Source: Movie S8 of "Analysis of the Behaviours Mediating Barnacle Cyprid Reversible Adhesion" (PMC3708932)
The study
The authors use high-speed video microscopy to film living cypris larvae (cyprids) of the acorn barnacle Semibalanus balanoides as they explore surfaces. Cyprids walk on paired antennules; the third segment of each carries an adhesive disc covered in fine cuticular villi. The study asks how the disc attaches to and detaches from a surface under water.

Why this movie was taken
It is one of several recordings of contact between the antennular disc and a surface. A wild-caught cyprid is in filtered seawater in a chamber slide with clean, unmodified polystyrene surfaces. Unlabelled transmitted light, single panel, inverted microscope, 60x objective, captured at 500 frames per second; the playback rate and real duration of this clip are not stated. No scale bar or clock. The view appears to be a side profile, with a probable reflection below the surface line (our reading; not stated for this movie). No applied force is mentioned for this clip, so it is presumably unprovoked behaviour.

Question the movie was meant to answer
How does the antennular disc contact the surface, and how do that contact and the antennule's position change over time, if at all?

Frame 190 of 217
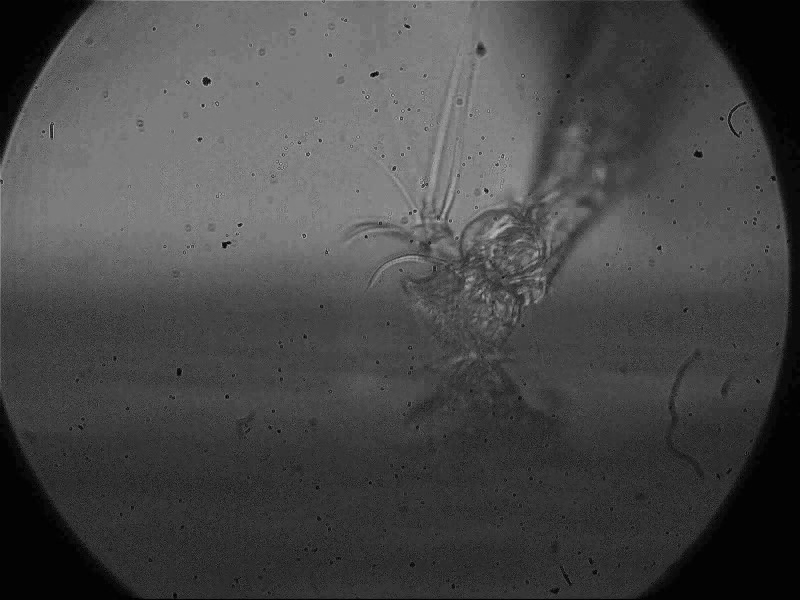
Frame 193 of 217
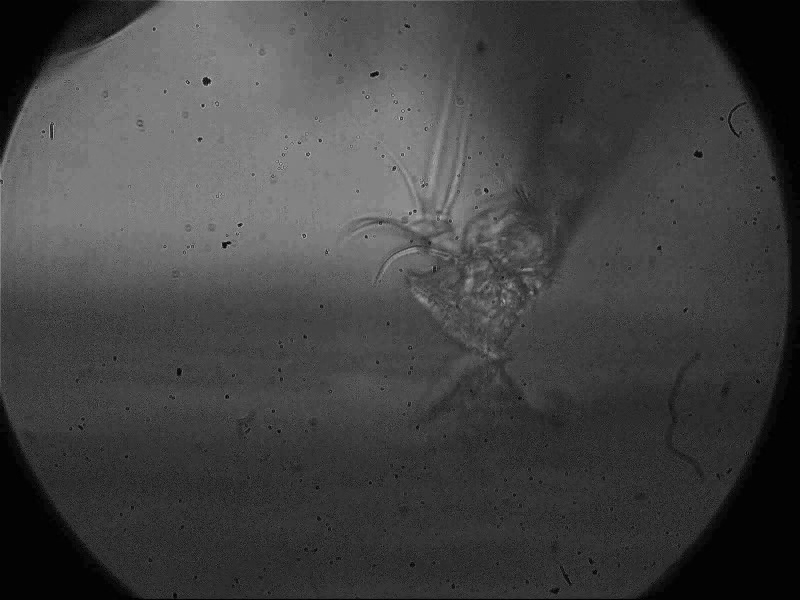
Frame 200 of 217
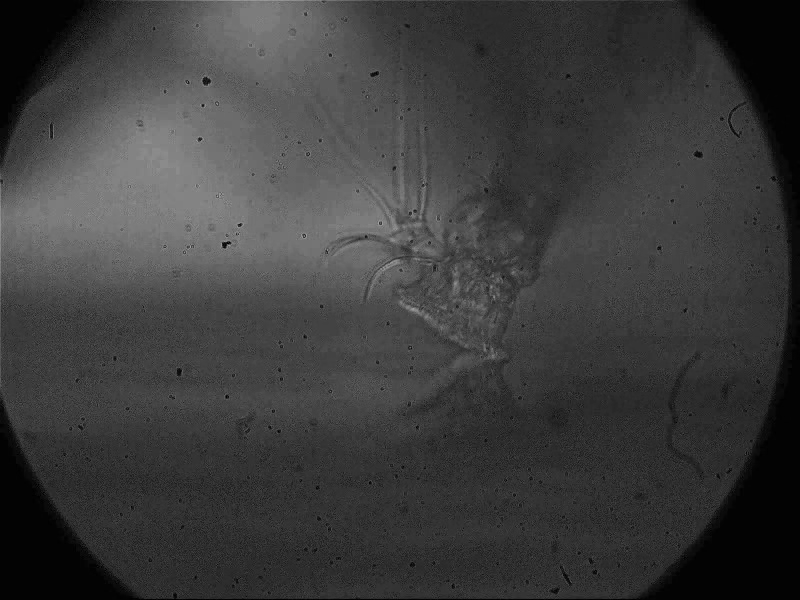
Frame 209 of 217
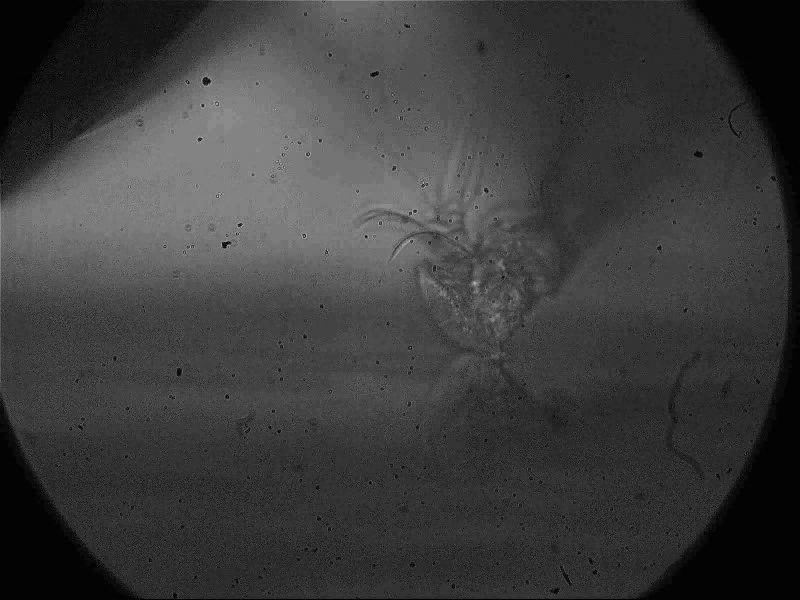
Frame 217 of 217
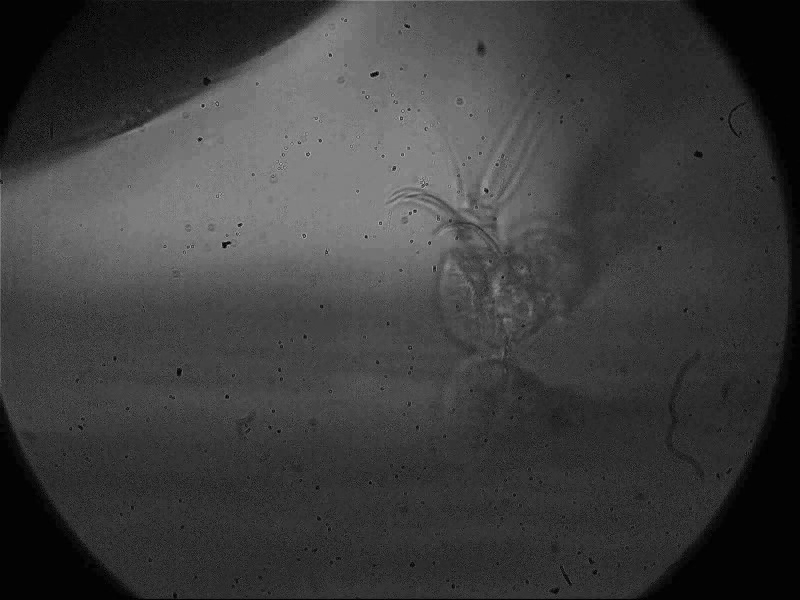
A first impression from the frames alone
Two-stage release: contact collapses within a few frames, then a small point holds for about 25 more. Seen: the contact line shortens from the fourth-segment side between about 188 and 192, then a near-point contact at the opposite edge stays in place to the last frame while the limb turns above it. Known: peeling is the proposed detachment mode for cyprid discs. A simple peel under steady load might be expected to run to completion, so the arrest is notable. Inference: the far edge may differ in villi, adhesive or local stiffness, or the load may fall once the disc tips. A held edge could also let the larva choose whether to leave. Turning in depth may hide further contact.

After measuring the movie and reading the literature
Barnacle larva's foot hangs on by its rim
In one filmed step, most of a barnacle larva's sticky foot lets go of plastic within about five frames while a small patch at one edge keeps hold for at least 24 more, which is what the authors themselves say this movie shows.

What could not be tested comes first. No force was recorded, the step was not imaged from below, and the clip ends before release, so the cause of the hold and its full length are unknown.

A barnacle cyprid walks on two antennules, each ending in a sticky disc. The first reader saw the disc lose most of its contact in a few frames and then hang on by one edge. In the one detachment in Movie S8 (n = 1), that is there. The contact line is about 75 pixels long at frames 184-188, its fourth-segment end sweeps inward between 188 and 192, and by 193-194 a corner about 15-25 pixels wide is left (by eye; kymographs). It is still attached in the last frame, 217, while the limb swings above it. No frames are repeated or spliced and dust stays still.

Three results temper this. An automatic bright-pixel count falls less sharply than the eye estimate, to 41-51 by 192-202 from about 60, probably because it includes the reflection. The patch is not fixed: it drifts about 10 pixels and from about 209 thins to a bright neck. And tracking by template failed.

In the other movies, S2 and S10 also leave the edge opposite the seta last, so 3 of 3 side views agree; but the pull is toward that edge in all three, which by itself could explain it. In S2 the peel front slows from about 3.3 to 1.5 pixels per frame and then runs to release, without stopping. S9 shows a sudden jerk off, but its contact cannot be measured. The fast-then-stalled sequence therefore appears in 0 of 5 other movies opened.

The best description is two-phase peeling. That the stall comes from slackening or turning of the pull is inference. Different villi at the far edge are not supported: the authors found little variation in density except around the axial seta. Adhesive distribution is untested.

The paper already reports the finding. Release occurs 'in a 2-phase manner', often leaving the larva 'adhered just by the very periphery of the disc (Movie S8)', and this movie's caption says the same. All four figures were opened and none plots this contact. Stalled peel fronts are also known from stick-insect pads under large shear. What remains new is only the frame-level timing of one event and its late thin neck, so interest is low.

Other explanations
(1) The far edge is stickier or differently built. For: it is last in 3 of 3 side views with visible peeling (S8, S2, S10). Against: in all three the limb leans or is drawn toward that edge, so pull direction alone predicts it; and the authors' SEM found little or no variation in villus density except around the axial seta. Adhesive protein was not mapped. About 0.15. (2) The late residue is a strand of adhesive, a seta or drawn-out villi. For: the thin neck at 209-217 and strands in Figure 3 and S10. Against: at 193-203 the disc corner itself meets the surface. About 0.25, for the last 8 frames only. (3) Broad contact hidden in depth. Disc and reflection separate on the left, but depth is unseen. About 0.1. (4) The larva holds the edge so as to choose whether to leave: untested; the authors saw no truly voluntary release after spreading. About 0.05.

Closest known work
PMC3708932 (opened, the source): same movie, same event, same two-phase reading; what is left is only the frame-by-frame timing and the late thin neck. PMC5046945 (opened in passages): the peel front under stick-insect pads was sometimes arrested or receded at large shear; same kind of stall, but in air, in an insect, with measured force. PMC9254672 (opened in passages): coral-barnacle cyprids step and jerk during inspection, with no disc-contact detail in the passages read. Searches in checks returned no other disc-level study of cyprid detachment; only open-access titles and abstracts were searched.

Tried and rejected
Template tracking of contact and fourth segment: locked to static dust. Bright-pixel count: kept only as a rough proxy, since the halo inflates it. My first statement that S2 peels with no slowing was wrong: tracking the peel front shows a slowing without a stop. Micrometres: no scale for S8. Seconds: relation of file frames to the 500 frames per second capture is not stated for this clip.

